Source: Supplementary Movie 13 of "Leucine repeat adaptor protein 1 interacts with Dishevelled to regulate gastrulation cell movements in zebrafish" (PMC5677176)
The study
The authors ask what the adaptor protein Lurap1 does in convergence and extension, the movements that narrow and lengthen the embryo, and how it relates to Dishevelled and the kinase JNK in Wnt/PCP signalling. They alter these proteins in live embryos and film individual cells.

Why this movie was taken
It belongs to a series comparing cells under different treatments. Wild-type embryos were injected with mRNA (100 pg) for caJNK, a constitutively active JNK. Labelled donor cells were transplanted at sphere stage into unlabelled recipients given the same mRNA, and cells in the notochord were filmed at about 90% epiboly. Green is membrane GFP (cell outline and protrusions); red is Histone2B-RFP (nucleus). Single panel; anterior is probably at the top, as in the matching figure. The methods give one image every 15 or 30 s for 15 or 30 min; which applies here is not stated. No clock or scale bar is visible. Identification rests on file order and the text citation.

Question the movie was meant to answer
What shape, orientation and protrusions do notochord cells have over time when JNK is constitutively active?

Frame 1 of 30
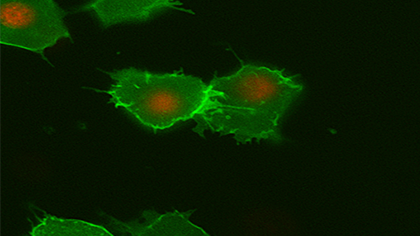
These are axial mesoderm cells forming the zebrafish notochord late in gastrulation. The dark surroundings are not empty: unlabelled recipient cells, also carrying constitutively active JNK, presumably pack around the few donors that show membrane GFP and Histone2B-RFP. In normal embryos, Wnt/PCP signalling through Dishevelled helps such cells elongate mediolaterally, concentrate protrusions at their medial and lateral ends, and pull between one another, so the tissue narrows and lengthens. JNK is one proposed output toward the cytoskeleton. Because every cell here received active JNK, the experiment asks whether kinase activity that no longer depends on the upstream cue disturbs that polarity.

At this moment the two central donors are in interphase, each with one rounded nucleus, and are only modestly elongated, roughly mediolaterally if anterior is at the top. The left cell sends thin filopodia from its free end, as a polarised cell would, but short spikes also dot its anterior edge. Its neighbour projects a long filopodium roughly anteriorly and has a ragged posterior margin. Where they meet, membrane signal is strong and fingers, one long and straight, extend over or under the right cell, probably from the left one. Protrusions are therefore not confined to the mediolateral ends, though one frame cannot show how persistent they are or that JNK caused this.

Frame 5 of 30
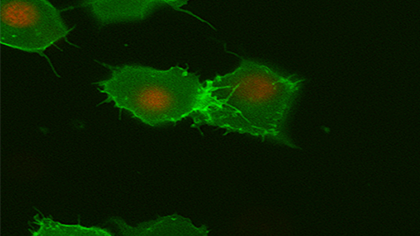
The left donor edges away mediolaterally while staying attached to its neighbour. Its nucleus moves about twice as far as its free end or the contact, and the neighbour's nucleus hardly moves, so the nuclei end up about 7% farther apart. The left cell's proportions stay about the same, so this is displacement of the cell, and of the nucleus within it, rather than mediolateral elongation. At the contact, the compact seam with a few fingers becomes a broad fan, and the long straight finger bends and is joined by others pointing in different directions. Active filopodia from the left cell, probing its neighbour, would explain this; some could instead be retraction fibres left as its edge pulls back.

Elsewhere, actin-based protrusions presumably turn over quickly. The left cell's longest free-end filopodia are replaced by shorter ones, yet its anterior edge keeps producing spikes. The right cell's anterior filopodium persists but kinks, while a tapered process lengthens from its posterior corner. A more anterior donor steadily extends a long filopodium obliquely. Off-axis protrusion is therefore sustained here, although without a control JNK's contribution remains unresolved.

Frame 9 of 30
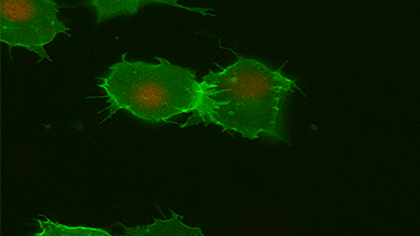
The left donor remodels its grip on its neighbour: the long, crossing fingers withdraw and a comb of shorter spikes fans out from a bright seam. The nuclei recover about half of their earlier separation, mainly because the right nucleus follows the left one. The spikes' common base supports the left cell as their source, and turnover without separation favours active filopodia over passive retraction fibres. At the posterior edge of the contact a thin sheet of membrane spreads between finger-like ribs, probably a lamellipodium of the right cell, so both kinds of protrusion coexist at one contact. Small membrane-bounded rings in the right cell persist as the fingers withdraw; these are probably endocytic vesicles.

The left cell becomes slightly blunter and rounder, not more elongated. It renews filopodia at its free end but also raises two hooked protrusions anteriorly. Nearby, the most anterior donor's thin filopodium thickens into a tapered, forked process swinging closer to mediolateral, while the adjacent cell replaces a long posterior filopodium with a broader, branched projection. Actin networks probably widen these extensions after filopodia form. Protrusive machinery thus works with active JNK, but remains only partly confined to the mediolateral ends.

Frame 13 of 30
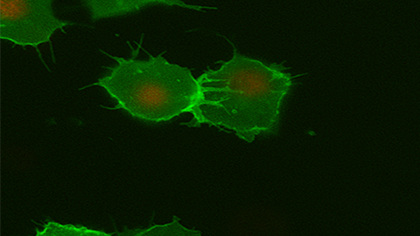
The left donor now sends protrusions out along two axes at once. The hooks on its anterior edge lengthen into straight, crossing filopodia, one of which forks, while the many spikes at its free end thin out to a few around a more pointed tip. At the contact, membrane first fills in between the finger bases and then recedes, leaving discrete fingers that run nearly mediolaterally toward the neighbour's nucleus. This probably reflects a shift from branched, sheet-like actin to bundled filaments. Just before this, one straight finger crosses the seam and lies over the left cell as well, so the right cell may be probing back. The nuclei keep their spacing, so the new fingers bring no visible net pulling together.

The right cell retracts its tapered posterior process, leaving a blunt, ruffled lobe, but keeps its long anterior filopodium and extends fine ones laterally. The donor on the far side of the left cell reduces its broad posterior projection to two thin filopodia, so such widening is reversible. Anterior and posterior protrusions are repeatedly rebuilt, consistent with weak directional restriction, though without a control this cannot be attributed to JNK.

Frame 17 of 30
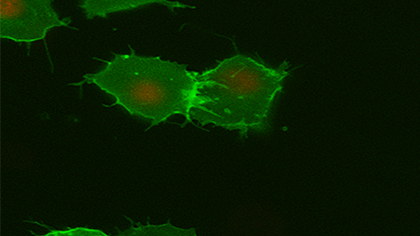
The left donor rebuilds its grip on its neighbour, reversing the bundling of the previous interval: its straight fingers shorten first, then membrane fills in between their bases, and a ragged fan spreads from the seam with a new finger angled posteriorly. Branched actin probably regains ground over bundled filaments here, so the two forms look interchangeable. Early on, a faint straight finger again lies over the left cell. The nuclei draw about 4% closer as the right one moves toward the contact, so a small net pull is possible, though tissue narrowing or movement of the nucleus inside its cell would look the same. A short rod lying over the right nucleus, separate from the seam, persists for most of the interval; it may be the tip of an overlying filopodium or a fold in the right cell's own membrane.

The left cell loses its long anterior filopodia, leaving short spikes, while its free end draws out into a point with a branching tip. It also grows an oblique posterior filopodium. The pointed tip is a modest mediolateral gain, but polarity is not consolidated. The right cell breaks its posterior lobe into narrow spikes, while the most anterior donor shortens its tapered process.

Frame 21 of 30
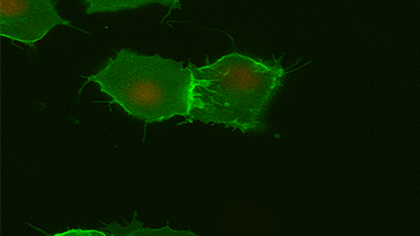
The left donor pulls back its broad fan on its neighbour, so the contact tightens into a straighter seam bearing two small membrane patches and slender fingers. Its long posterior finger extends, disappears, then reappears and fades again within a few frames, so contacts are either rebuilt quickly or slip in and out of focus. Nuclear spacing hardly changes: adhesion holds without visible traction drawing the cells together. The rod over the right nucleus is soon lost, favouring a transient filopodium or fold over a stable structure.

The right cell lengthens filopodia from its lateral-anterior corner as its posterior spikes shorten, a modest mediolateral bias. Yet its anterior filopodium persists, now visible as a long arc ending near a filopodium from the most anterior donor; contact is unresolved. That donor has lost its mediolateral tapered tip and points a filopodium posteriorly instead. The left cell sheds anterior spikes but swings its posterior filopodium to point almost straight posteriorly. Directional bias thus shifts from cell to cell rather than consolidating.

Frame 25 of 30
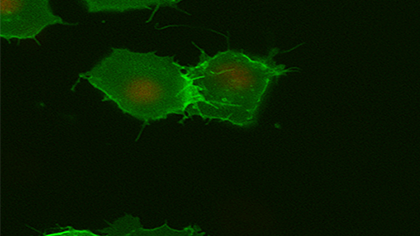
The pair resumes its slow approach: the right nucleus moves steadily toward the contact, mostly early on, while the left nucleus moves much less, and their spacing falls by about 4%. The right cell's far margin also comes inward, leaving it a little shorter mediolaterally. Traction through the contact could do this, but so could rounding of the right cell or its nucleus shifting inside it.

Meanwhile the contact breaks its straight seam into a crooked mesh. Fingers lengthen over several frames, one reaching nearly across the neighbour below its nucleus, and short ones again point back over the left cell, strengthening the case that the right cell contributes too. In the last frame a rod again lies over the right nucleus, longer than the one lost earlier, so such structures come and go.

Off-axis protrusion continues. The right cell raises a veil-based filopodium anteriorly beside the contact and keeps its long anterior one, while a posterior-corner filopodium comes and goes. The left cell's posterior filopodium shortens onto a broad base, then regrows obliquely. One posterior donor spreads a broad, thin veil anteriorly, so sheet-like protrusions are also not held to the mediolateral ends.

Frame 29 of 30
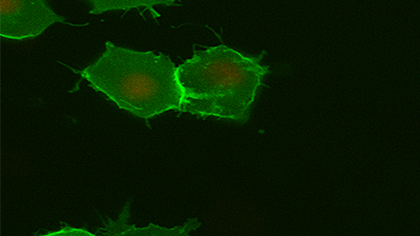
The left donor's contact with its neighbour smooths: by the end of the interval the mesh is a bright, nearly continuous seam as most fingers withdraw, while one survivor broadens into a ragged process extending mediolaterally beneath the neighbour's nucleus. Adhesion and branched actin probably replace scattered probing here. The nuclei draw about 5% closer, the fastest approach so far. The whole pair shifts toward the left cell's free end, but unevenly: the right cell's far margin moves most, the seam less, and the left cell's free end and nucleus least, so both cells become slightly shorter mediolaterally. Compression from the surrounding tissue or contraction of the cells would explain this better than one cell crawling between its neighbours, so it is not clear evidence of productive intercalation.

The left cell adds an oblique filopodium at its free end and shortens its posterior one, yet its anterior corner juts out. The right cell's rod lengthens and is then lost, most of its lateral filopodia retract, and its long anterior arc breaks up or leaves focus. Meanwhile the most anterior donor thickens its posterior protrusion and the most posterior donor draws its anterior veil up into a spike. Off-axis protrusion thus persists with active JNK, without lasting mediolateral elongation in the central pair.

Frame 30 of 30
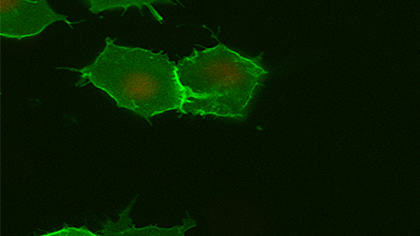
The pair ends the movie still attached and still remodelling. The left donor's contact, nearly smooth one frame ago, again bears short spikes, several pointing back over the left cell, so the smoothing was momentary. The ragged process beneath the neighbour's nucleus condenses into a brighter, forked base, probably as its actin sheet gathers into bundles. Nuclear spacing hardly changes.

Protrusions elsewhere turn over within this single frame step. The left cell's free-end filopodium swings from oblique to nearly mediolateral, while a thin one persists posteriorly. The most anterior donor gathers its posterior spikes into a stout, straight rod, and the most posterior donor draws its anterior veil into a longer, tapered spike.

Over the movie, cells with active JNK stay adhesive and protrusive but only modestly elongated, with protrusions in many directions. The wild-type notochord cell filmed for the same series stays two to three times longer than tall and protrudes only at its mediolateral ends. The contrast fits weakened mediolateral polarity, though one control cell, imaged at a different depth, cannot show that JNK alone is responsible.

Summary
Notochord cells normally use Wnt/PCP polarity to elongate mediolaterally and pull between one another, narrowing and lengthening the axis. Here donors and recipients carried active JNK. With no clock, I time by frame; 30 frames would fit a 15 min film at 30 s, or about 7 min at 15 s. The central pair stayed attached and neither cell divided. Their nuclei moved about 7% apart by frame 5, then drew slowly and unevenly closer, ending about 10% nearer than at the start, with the fastest approach in frames 25–30. At the contact, long crossing fingers gave way to a comb of short spikes by frame 9, then discrete fingers alternated with broader fans until about frame 21. A crooked mesh at frame 25 smoothed to a narrow seam with one forked process by frame 30. Elsewhere filopodia and veils were repeatedly rebuilt, probably by actin turnover. Lasting mediolateral elongation never appeared: the left cell broadened anteroposteriorly and the right shortened mediolaterally.

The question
This movie answers partly. The two central cells remain polygonal and only modestly longer mediolaterally. The left cell falls from roughly 1.6 times longer than tall in frame 1 to about 1.4 in frame 30; the right is only about 1.2 and ends slightly rounder. Some mediolateral bias persists: the left cell's free end keeps filopodia and becomes pointed by frame 17. Protrusions also point anteriorly, posteriorly and obliquely, shown by the left cell's anterior hooks (frame 9) and posterior filopodium (frame 25), and the anterior donor's posterior rod (frame 30). By contrast, the wild-type notochord cell in Supplementary Movie 7 goes from 2.3 to 3.0 times longer than tall and protrudes only at its two ends. MZlurap1 mutant cells in Supplementary Movie 8 are, like these, short with long off-axis filopodia. This fits weakened polarity. Causation by JNK is still not settled: each movie shows one or two cells, and the blurred nuclei here suggest a plane near the cell face, where more filopodia show. Wild-type axial cells are also only somewhat elongated at 80% epiboly and elongate further by the end of gastrulation [PMC5882663], so stage matters.

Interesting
First, the surrounding tissue may still converge and extend. A labelled fragment beyond the right cell closes on the pair (frames 1–30), and its distance to a fragment beyond the left cell shrinks by about a quarter, so drift of the whole field is not the cause. The gap to the posterior donors widens meanwhile. Recipients could be narrowing and lengthening despite poor donor elongation. Confidence is low to moderate, since the fragments may ride single motile cells; tracking nuclei in fully labelled tissue would test it.

Second, the contact looks asymmetric: most fingers overlie the right cell. Only a few lie over the left one, briefly in frames 12, 14 and 18 and more often from frame 25. One cell may mainly protrude while its neighbour serves as substrate. Confidence is moderate to low, because ownership of the membrane is ambiguous; two differently coloured membrane donors with cadherin and actin reporters would settle it.

Third, the right cell's anterior apex carries a long filopodium in frames 1, 9, 17 and 25, with a short branched one at frame 30, while others turn over. It could be a stabilised adhesive or signalling filopodium. The recurring position is fairly certain, the function a guess; volumetric imaging with tagged Wnt or adhesion proteins, then laser cutting, could test it.

